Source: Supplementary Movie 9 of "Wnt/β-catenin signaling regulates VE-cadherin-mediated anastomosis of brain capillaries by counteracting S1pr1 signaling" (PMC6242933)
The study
The authors film capillaries (central arteries, CtAs) growing in the hindbrain of living, anaesthetised zebrafish embryos. They block Wnt signalling at chosen times, with a drug or with a dominant-negative Tcf (dnTcf) made only in endothelial cells, and test what this does to the vessels.

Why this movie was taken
It is the control for the dnTcf experiment. The embryo was heat-shocked at 26 hours post fertilisation (hpf) so that its endothelial cells make mCherry alone, without dnTcf. Tg(fli1a:lifeact-GFP) labels the actin cytoskeleton of endothelial cells. The file is a single greyscale panel, most likely this GFP signal; no separate mCherry channel is evident. Confocal stacks every 20 min, starting at around 34 hpf; dorsal view, anterior to the left. The tiny clock at lower right cannot be read reliably, and the scale bar at lower left has no stated length. No vessel is labelled in the frames.

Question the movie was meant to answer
How do the shape, position and connections of the capillary sprouts change over time in a control embryo?

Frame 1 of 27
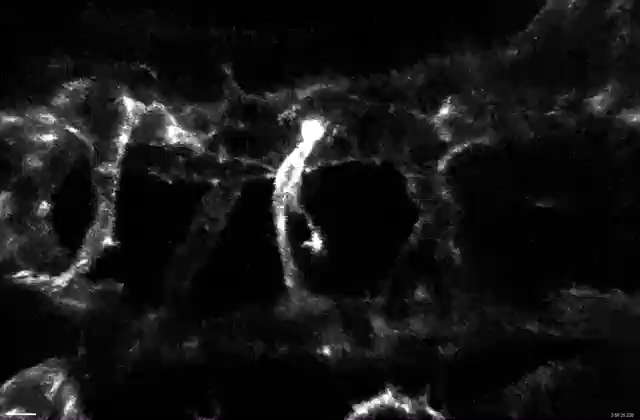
Endothelial cells are building the first capillaries inside the hindbrain. In zebrafish, the central arteries (CtAs) normally sprout from the dorsal wall of the paired primordial hindbrain channels and grow dorso-medially through the neural tissue toward the midline basilar artery (PMC4456509); neighbouring sprouts can also join one another. Tip cells explore with actin-rich filopodia while stalk cells follow, and lumens open to carry blood. Neural Wnt ligands, acting through Gpr124 and Reck, are known to guide this invasion by activating β-catenin/Tcf transcription in endothelium. The dnTcf experiment asks what that transcription contributes as sprouts grow and connect. Here endothelial cells should make only mCherry, so this embryo gives the baseline.

The network is already partly built at about 34 hpf; the recording clock starts near 4 h, so the embryo may be older if that age marks time zero. Lifeact-GFP outlines two diffuse longitudinal zones, the lateral one probably a primordial hindbrain channel and the medial one the basilar artery. The faint columns between them may be the connections known to line the hindbrain ventrally (PMC4456509) rather than CtAs. The strongest column stands on the medial zone, ends laterally in a compact actin-rich swelling and sends out a thin side branch with a knobbed end, probably an exploring tip. The swelling could be a rounded cell, a sprout seen end-on or a contact site. Overlaps in this projection do not prove connections, and signal strength may reflect reporter level as well as actin.

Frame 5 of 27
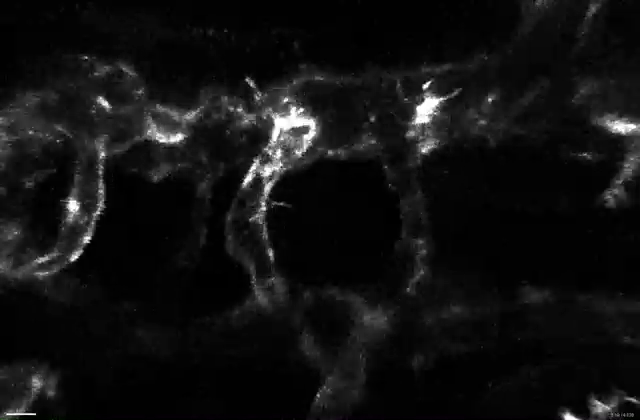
The strongest column is changing from a narrow cord into what looks like an open tube, while its endothelial cells abandon one route and explore another. The side branch shrinks to a stub within about 20 min and is gone by 40 min, so it was a transient protrusion that probably found no stable partner. The compact swelling then puts out actin-rich filopodia, which favours an active sprout end over a passive contact site. The column prepares to open before it widens: a faint flank appears along its anterior side, and by 1 h a dim pocket splits its lateral part. In the last 20 min much of its length widens to roughly double, with two actin-lined walls around a dim core and a loop at its lateral end, while its medial foot stays on the medial zone. Lumen opening, perhaps helped by blood pressure, would explain this, but flow is not visible and cell spreading could look similar.

Beside the next posterior column, a curved actin-rich process shortens while a compact, bright cell grows spikier. On the far side of the medial zone, a thin strand reaches a bright arc, and a broader vessel later occupies that gap, suggesting a new connection that enlarged.

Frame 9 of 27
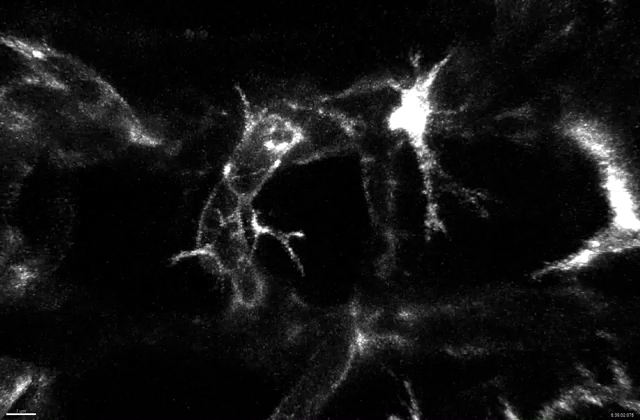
Endothelial cells in the strongest column now sprout from the wall of a vessel that already looks open. Over 80 min, a short spike on its posterior side becomes a branched process with a thick base, and a second process emerges from the anterior side. Both probably use actin polymerisation to explore the tissue for new partners; neither has visibly connected. The column keeps its dim core, which supports a lasting lumen over brief cell spreading, and fine actin lines crossing it may be cell borders. Its medial end becomes a rounded, hollow-looking foot at the edge of the medial zone.

The spiky cell, which sits over the lateral zone, sends a process toward the medial zone, as expected of a new CtA sprout. It lengthens steadily from the first 20 min onward and then branches. This process runs beside the faint column but is separate from it. Within 20 min that column meets a broad vessel from the other side at the medial zone, suggesting a connection, though the contact is less clear later. The most posterior sprout also extends a tapered tip into the avascular space.

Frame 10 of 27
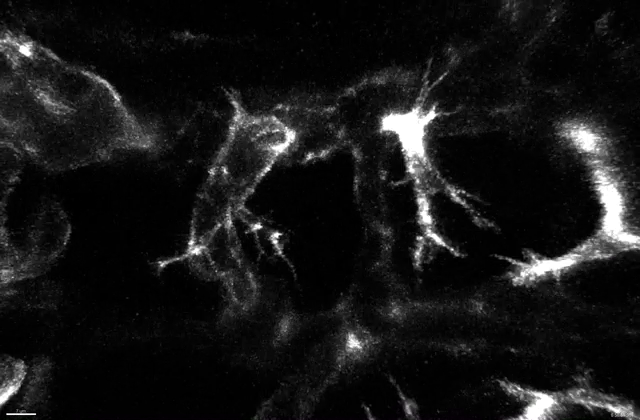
Two neighbouring sprouts are now growing into the same avascular space, and their leading ends are approaching each other. In 20 min the spiky cell's main process forks at its end, with one prong angled posteriorly, while its faint side branch becomes a longer, thicker arm. The most posterior sprout advances too: its tapered tip broadens into an actin-rich front with several filopodia, one pointing toward that prong. The gap between the nearest tips shrinks to roughly a third, but no contact is visible. In other zebrafish vessels, tip-cell filopodia make first contact before VE-cadherin junctions form, so this could be the prelude to anastomosis. Whether the cells sense each other or follow a shared cue such as VEGF cannot be told here.

On the open column, the posterior process loses its thick base and becomes thin and beaded, probably remodelling or starting to retract, while the anterior process persists and reaches slightly farther. Neither has visibly found a partner.

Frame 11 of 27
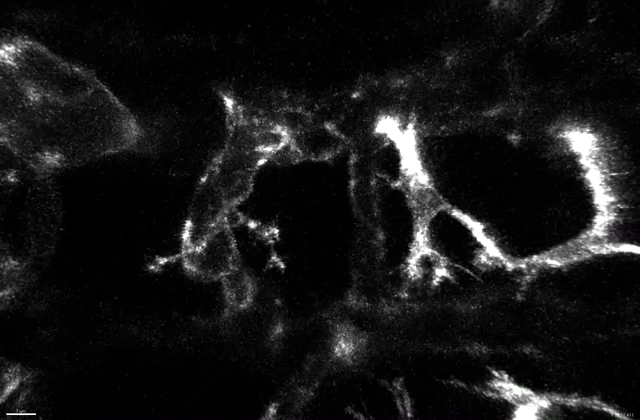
The two neighbouring sprouts appear to have met, making the first likely anastomosis between them in this movie. Within 20 min the spiky cell's side arm extends and thickens into an actin-rich cord that runs without a visible gap into the tip of the most posterior sprout, partly enclosing the avascular space between them. The posterior sprout's broad front narrows and loses most of its filopodia, leaving a short spur. In other zebrafish vessels, tip cells become less exploratory once VE-cadherin junctions form; that probably explains this quieting, although junctions are not labelled and overlap in depth is possible. The cord looks solid, with no clear lumen.

I had singled out the main process's posterior prong as the likely partner, but the side arm made the join. The main process instead ends in knobs and a fine filopodium, so its tip is still exploring. On the open column, the posterior process shortens into beads, supporting retraction, while the anterior one blunts.

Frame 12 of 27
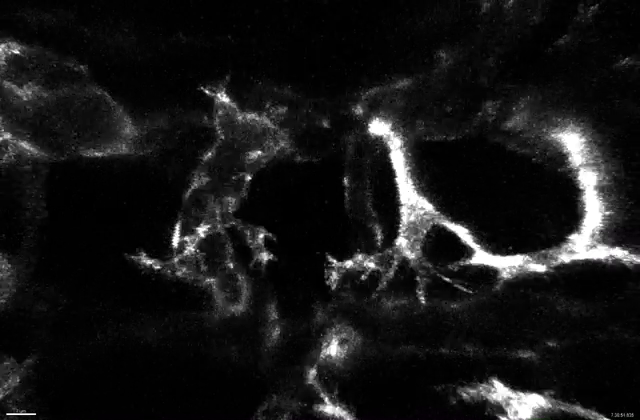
The join between the two posterior sprouts holds for another 20 min and looks stronger, which favours a real anastomosis over a passing overlap. The cord stays continuous and its actin signal grows brighter and thicker around the meeting point, perhaps as the endothelial cells reinforce a new junction. It still shows no clear lumen.

The spiky cell has redirected its free end. Its main process, last seen as a knobbed end, now sends a broad, ragged arm anteriorly past the lower end of the faint column, while several filopodia still probe sideways and posteriorly. This rapid spread probably reflects branched actin assembly, and shows that joining one neighbour has not stopped the cell exploring.

On the open column, the posterior process is spiky and broader again, so I was wrong to read its thinning as retraction; it was probably remodelling. The anterior process also lengthens. The gap between the posterior process and the spiky cell's arm has more than halved, but they do not touch.

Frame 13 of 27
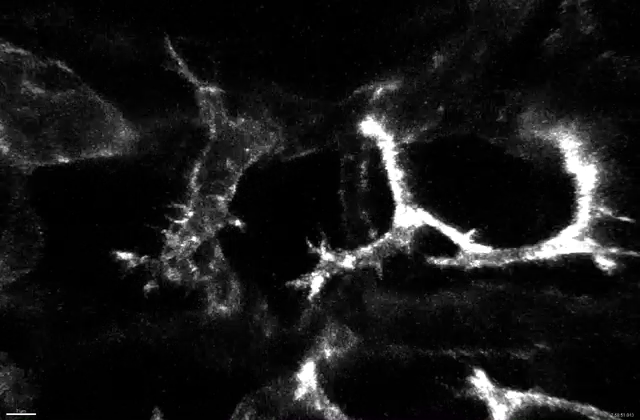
The joined pair of sprouts is consolidating while the spiky cell commits its free end to one direction. Its ragged arm gathers into a firmer stalk with a forked, actin-rich front that advances anteriorly, and its posterior filopodia largely disappear. This probably reflects a return to polarised tip-cell migration.

The anastomosis persists for a third frame. Beneath it, the spur on the most posterior sprout lengthens anteriorly toward the spiky cell's body, narrowing the opening in the small loop; it could become a second contact, but a gap remains. The cord's posterior part now has a dimmer centre between brighter edges, possibly overlapping cells or early lumen formation, though no clear tube is visible.

The open column's posterior process shrinks to a short knob, so the spiky arm's advance barely narrows the gap between them. The column still extends its anterior process, and its lateral end sends out a long, thin protrusion anteriorly, so this vessel keeps testing other routes.

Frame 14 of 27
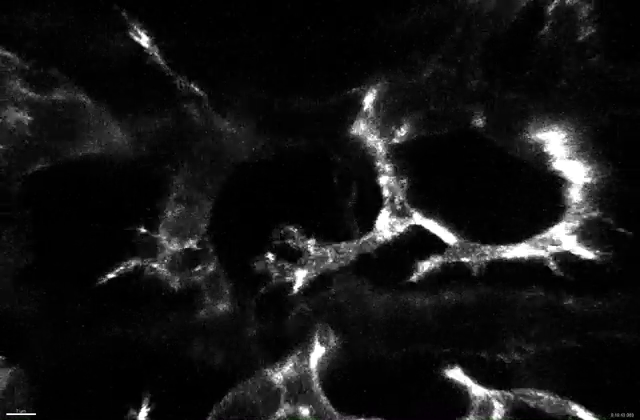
The join between the two posterior sprouts holds, but the endothelial cells are not adding the second contact I suggested. The most posterior sprout's spur turns away from the spiky cell's body toward the medial zone, and the small loop between them opens wider. The bridge is now a thin, actin-rich strand leading into a broader posterior segment with a mottled, dimmer interior. This fits cells spreading or rearranging around the new junction, perhaps before lumen formation, but no continuous tube is visible. New short protrusions on that segment show that the joined sprout is still exploring.

The spiky cell's front changes from a fork into a ragged, ring-like spread, and its arm broadens. This probably reflects ruffling or merging protrusions around a gap rather than a lumen. It lies nearer the open column but does not touch it.

That column has lost its posterior knob, while its anterior process and lateral protrusion lengthen. Its walls are fainter, possibly because of depth or focus, so collapse cannot be inferred.

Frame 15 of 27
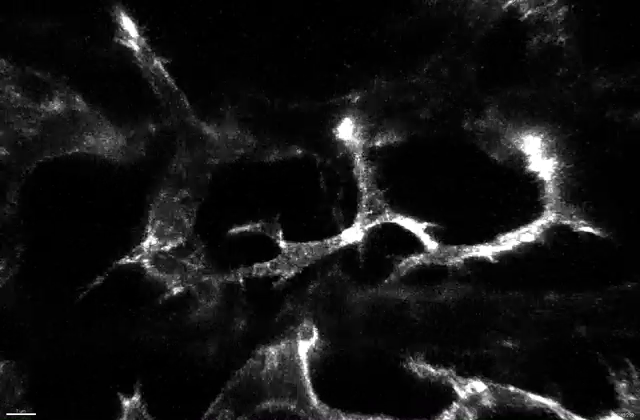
The spiky cell appears to have found a second partner: its arm now reaches the open column, probably starting another anastomosis. Over 20 min the ragged front resolves into two processes. One hooks round a dark gap and ends free, while the other tapers anteriorly into a faint, beaded strand that meets the column's medial end. That split supports my reading of the ring as protrusions around a gap, not a lumen. The contact is dim, so overlap in depth remains possible and later frames must show whether it lasts. If it holds, one cell's opposite arms would link the open column to the most posterior sprout, forming a longitudinal connection.

The earlier join persists as a continuous, actin-rich bridge, now bowed and still without a clear tube. The posterior segment has fewer, shorter side protrusions, consistent with quieting after joining, and its spur thins.

The column's lateral protrusion broadens with brighter edges, perhaps as more endothelial cytoplasm enters it, while its anterior process becomes finer.

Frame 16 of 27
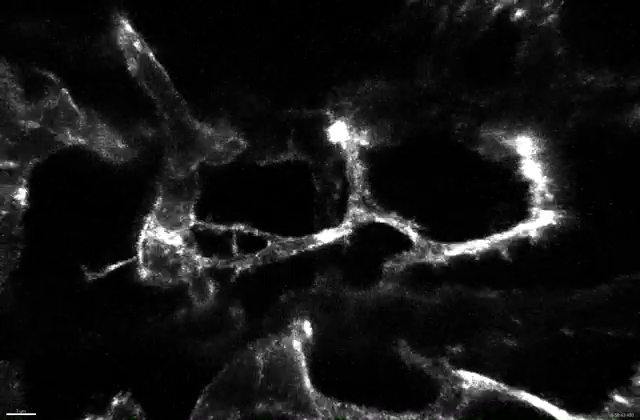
The spiky cell is strengthening its link to the open column, which favours a second anastomosis over a chance overlap. The faint, beaded strand is now a clearer cord entering the column's medial end, and the hooked process that ended free has extended to meet the column's posterior wall. The two contacts enclose a slit spanned by a fine cross-strand. Because the free hook partly encircled this gap before, it is probably tissue between two protrusions rather than a lumen; the cells may later merge the strands or prune one.

Actin is now bright across the column's medial end, perhaps marking reinforced junctions. The column's two walls are clear again, so their earlier fading was not collapse, and a blunt bulge grows posteriorly from its lateral part. Its anterior process is shorter and forked.

The first join persists for a sixth frame. The most posterior sprout has lost its posterior side spike but still bears short medial protrusions, so its quieting is incomplete.

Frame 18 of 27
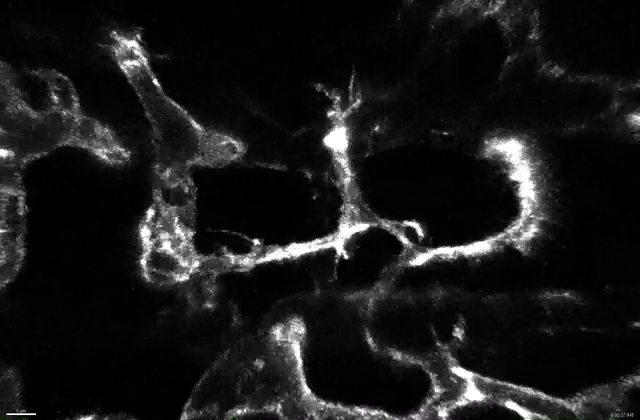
The most posterior sprout is now probably joining a sprout from across the midline, so the network starts to link its two sides here. Its spur, which I had seen thinning, lengthens over the medial zone in the first 20 min while a process from the vessel on the far side reaches toward it. By 40 min a faint strand runs between them. Both partners advanced, which favours tip-to-tip anastomosis, but the dim middle leaves overlap in depth possible.

The double contact on the open column resolves by pruning. The hooked strand detaches from the column's wall within 20 min and shrinks to a thin free filament, while the other cord stays attached and brightens. The endothelial cells probably keep the more stable contact and withdraw the redundant one. The column also loses its anterior process.

The spiky cell still explores: new filopodia branch from its bright lateral end, others point medially, and a fresh hook grows from the first bridge. Actin outlines a mesh in the column's medial end, perhaps cells rearranging around the lumen; the new links show no clear lumen.

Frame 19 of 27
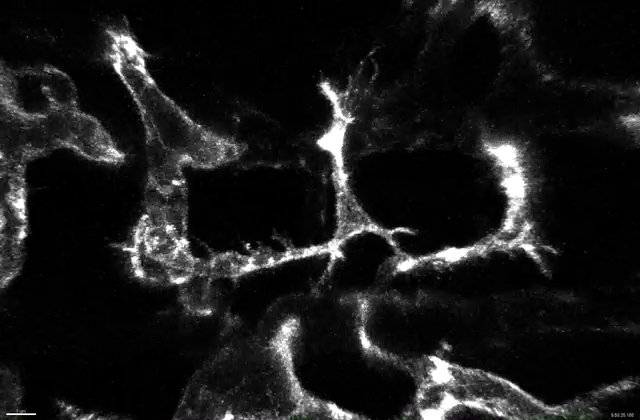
The new link to the open column is starting to change from a solid cord toward a vessel-like segment. Its column-side half widens within 20 min into actin-lined edges around a mottled, dimmer interior, while the part next to the spiky cell stays narrow. This is probably early lumen extension from the column or cells rearranging along the join; no continuous tube is visible. The free hooked filament is no longer distinct, and short filopodia now line the widened segment. The hollow-looking foot beside the junction is the column's original medial end, so for now the column keeps both its old foot and the new link.

The process from across the midline thickens and brightens toward the medial zone, supporting active growth there, but the dim middle of the cross-midline link is no clearer, so that anastomosis remains provisional.

The spiky cell lengthens a medial process, while its lateral filopodia reorganise into a thicker prong and a fine looping one. The most posterior sprout sends new branched filopodia posteriorly from its bend, so joining neighbours has not ended its exploration. Short protrusions from the vessel across the midline, which made no visible contact, retract to a small knob.

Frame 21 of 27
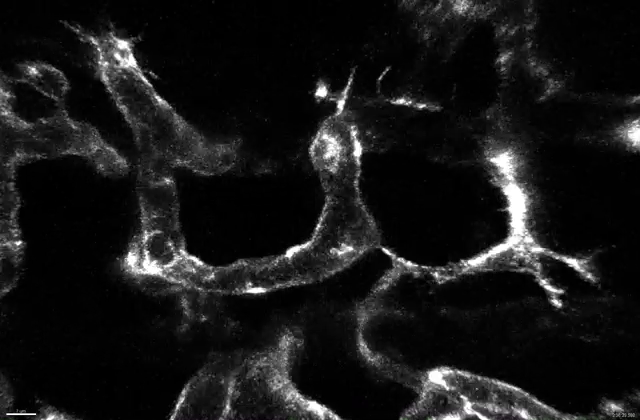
The new link to the open column has abruptly become a wide, vessel-like segment, probably as a lumen pushed through it from that already open column. The column-side half swells first; within the next 20 min two actin-lined walls around a dim core run continuously through the link and the body of the spiky cell to its lateral end. Blood pressure could drive this inflation, although flow and the luminal membrane are not visible. The "spiky cell" may be more than one cell, so the lumen could run through or between cells. As the link opens, the column's old medial foot breaks into faint fragments; the cells may be withdrawing it, or it may be sinking out of view.

Expansion stops at the first bridge, which loses its hook and remains a narrow neck. The cross-midline strand now runs without a clear gap into the most posterior sprout where that bridge ends, strengthening the case for anastomosis.

The inflated segment loses its medial process and most lateral filopodia, leaving thin remnants. In trunk vessels, filopodia likewise stop before lumens open (PMC2685470). By contrast, the most posterior sprout's filopodia lengthen and thicken into two branched arms, so exploration is shifting posteriorly.

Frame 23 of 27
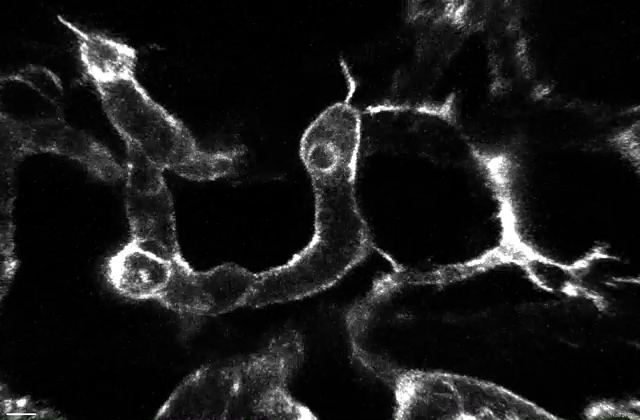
The most posterior sprout now seems to favour its partner across the midline over its first one. The cross-midline strand thickens into a broad limb running without a visible gap into the sprout's stem, which shows two actin-lined edges around a mottled, dimmer interior. That supports anastomosis and perhaps early lumen formation. Meanwhile the first bridge stretches into a longer, finer strand. It may be pruned, though it is still attached and tension from rearranging neighbours could also thin it.

The inflated segment keeps its open core, so the lumen is probably stable, while the column's old medial foot fades to a smear. An actin ring sharpens in the segment's rounded lateral end and a brighter one at the column's medial end; these could be junctional rings, membrane bulges or a bend seen end-on. An anterior vessel's blunt tip comes up against the column's lateral part, a possible further junction with no shared lumen visible.

I called the segment's lateral processes remnants, but one thickens and extends posteriorly to a flared foot, so exploration continues there. The most posterior sprout's arms also fork further, while the column's lateral tip becomes a compact, actin-rich cap with one long filopodium.

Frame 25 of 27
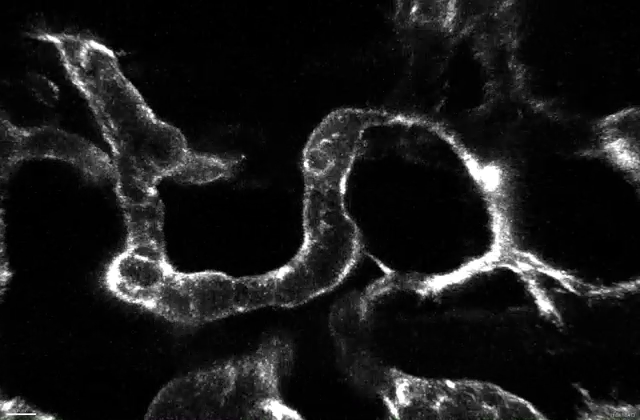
The posterior sprouts are closing two more circuits, and the cross-midline limb is opening into a vessel. In the first 20 min, the inflated segment's flared process crosses the remaining gap to the bright actin-rich knot on the most posterior sprout. By 40 min it forms an unbroken arch with a broadened base, while the neighbouring filopodia disappear. This is probably a new anastomosis. The pair now share two links around one avascular island, so the fine first bridge may be redundant, but it still holds.

Over the midline, the limb widens by roughly half and separates into two actin-lined walls around a dim core, probably as lumen spreads from the already wide vessel on the far side. The sprout's own stem instead turns more uniformly bright, so opening seems to pause there.

The sprout's posterior arms shorten and lose branches. One meets a strand coming from farther posterior, and the contact lengthens into a continuous thread, suggesting tip-to-tip joining. Another arm stays free.

The column's compact lateral cap becomes an actin-lined tube with a dim core nearly reaching its tip, probably lumen extension. The anterior vessel's tip stays against the column. The ring in the segment's lateral end breaks up, which suggests rearrangement rather than a fixed structure.

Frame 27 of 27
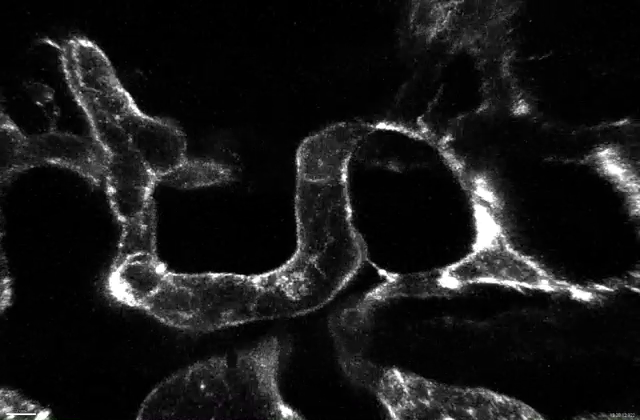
The most posterior sprout is probably opening a lumen from its midline connection toward its branch point, turning an exploratory junction into part of a vessel. The cross-midline limb keeps its two walls and dim core. Beside it, within 20 min, the bright medial stem separates into actin-lined edges around dimmer pockets; by 40 min the stem is paler and the branch point is a triangular chamber with a dim core. The order, from limb to stem to branch point, fits a lumen advancing from across the midline, although cell spreading could contribute and flow is not visible. The free posterior arm thins, then disappears, while the joined arm persists, suggesting the unpartnered process was withdrawn.

The bright knot shifts along the sprout toward the branch point, perhaps as a cell body or actin-rich junction moves. The arch persists but still lacks a clear lumen and bears new short spikes. The fine first bridge survives too, so its pruning remains unproven. The inflated segment stays open, with a crisp transverse actin line, probably a cell border. By the end, this control embryo has joined sprouts into loops and opened some links, while others remain narrow.

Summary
Endothelial cells build this hindbrain network by sprouting with actin-rich filopodia, joining, and then opening selected links. Times count 20 min per frame from the first; the recording clock agrees with that spacing but starts near 4 h, so the age of 34 hpf at the first frame is uncertain. By 1 h 20 min, the strongest column looks like an open tube, yet still sprouts from its wall. At 3 h 20 min, the spiky sprout appears to join the most posterior sprout. It reaches the open column from 4 h 40 min to 5 h, and one of its two contacts is gone by 5 h 40 min. By 6 h 40 min, about 2 h after first contact, a wide, dim-cored segment runs from the column through the former spiky sprout, probably as a lumen spreads, while the column's old medial foot fades. A cross-midline link appears at about 5 h 40 min and is a two-walled, dim-cored limb by 8 h. An arch joins the posterior pair by 8 h. By 8 h 40 min, the posterior branch point has a dim core, while the first bridge is still thin 5 h 20 min after it formed. Anastomosis and lumen opening are inferred, because junctions and blood flow are unlabelled.

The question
The movie answers this partly. Control sprouts change from filopodia-bearing cords into a looped network that includes wide, smooth-walled segments (frames 11, 15, 21, 25 and 27). Their tips extend, fork and withdraw, while free ends redirect toward neighbouring vessels. New links run along the hindbrain (frames 11, 15 and 25) and probably across the midline (frames 18 to 25); an anterior vessel's tip also comes to rest against the open column (frames 22 to 25). Frames 20 and 21 best show the widening. A drug-vehicle control embryo from the same study (Supplementary Movie 5) makes similar U-shaped tubes from neighbouring sprouts, so this pattern is not peculiar to one animal. Projection overlap leaves some contacts uncertain, drifting anatomy prevents exact position measurements, and vessel names are inferred from position. One control embryo cannot show what endothelial Tcf activity contributes; that needs matched dnTcf embryos.

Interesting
1. *Widening spreads from already open vessels and spares the thin bridge.* It runs from the column to one end of the bridge, and later from across the midline through limb, stem and branch point at the other end. Pressure may inflate new links only where junctions or cell arrangement permit. Confidence is moderate for the sequence, low for the cause. Test with a luminal membrane marker and dye angiography, then stop the heartbeat.

2. *The spiky sprout makes two contacts with the column, but only one survives (frames 16 to 18); the column's old medial foot then fades as the new link opens (frames 20 to 24).* Endothelial cells may stabilise one route and withdraw redundant ones, although the foot could instead sink out of view. Confidence is moderate for the strand, low for the foot. Test by imaging VE-cadherin and ZO-1 in full depth, and by laser-cutting the favoured strand to see whether the other persists.

3. *The sprout keeps exploring after joining, and later forms a second route to the same neighbour.* Tip behaviour may be controlled locally within a cell or vessel, so one junction does not silence every end. Confidence is high for continued protrusion, low for the mechanism. Test with mosaic single-cell labelling and live Notch or VEGF-signalling reporters, comparing joined and free ends.

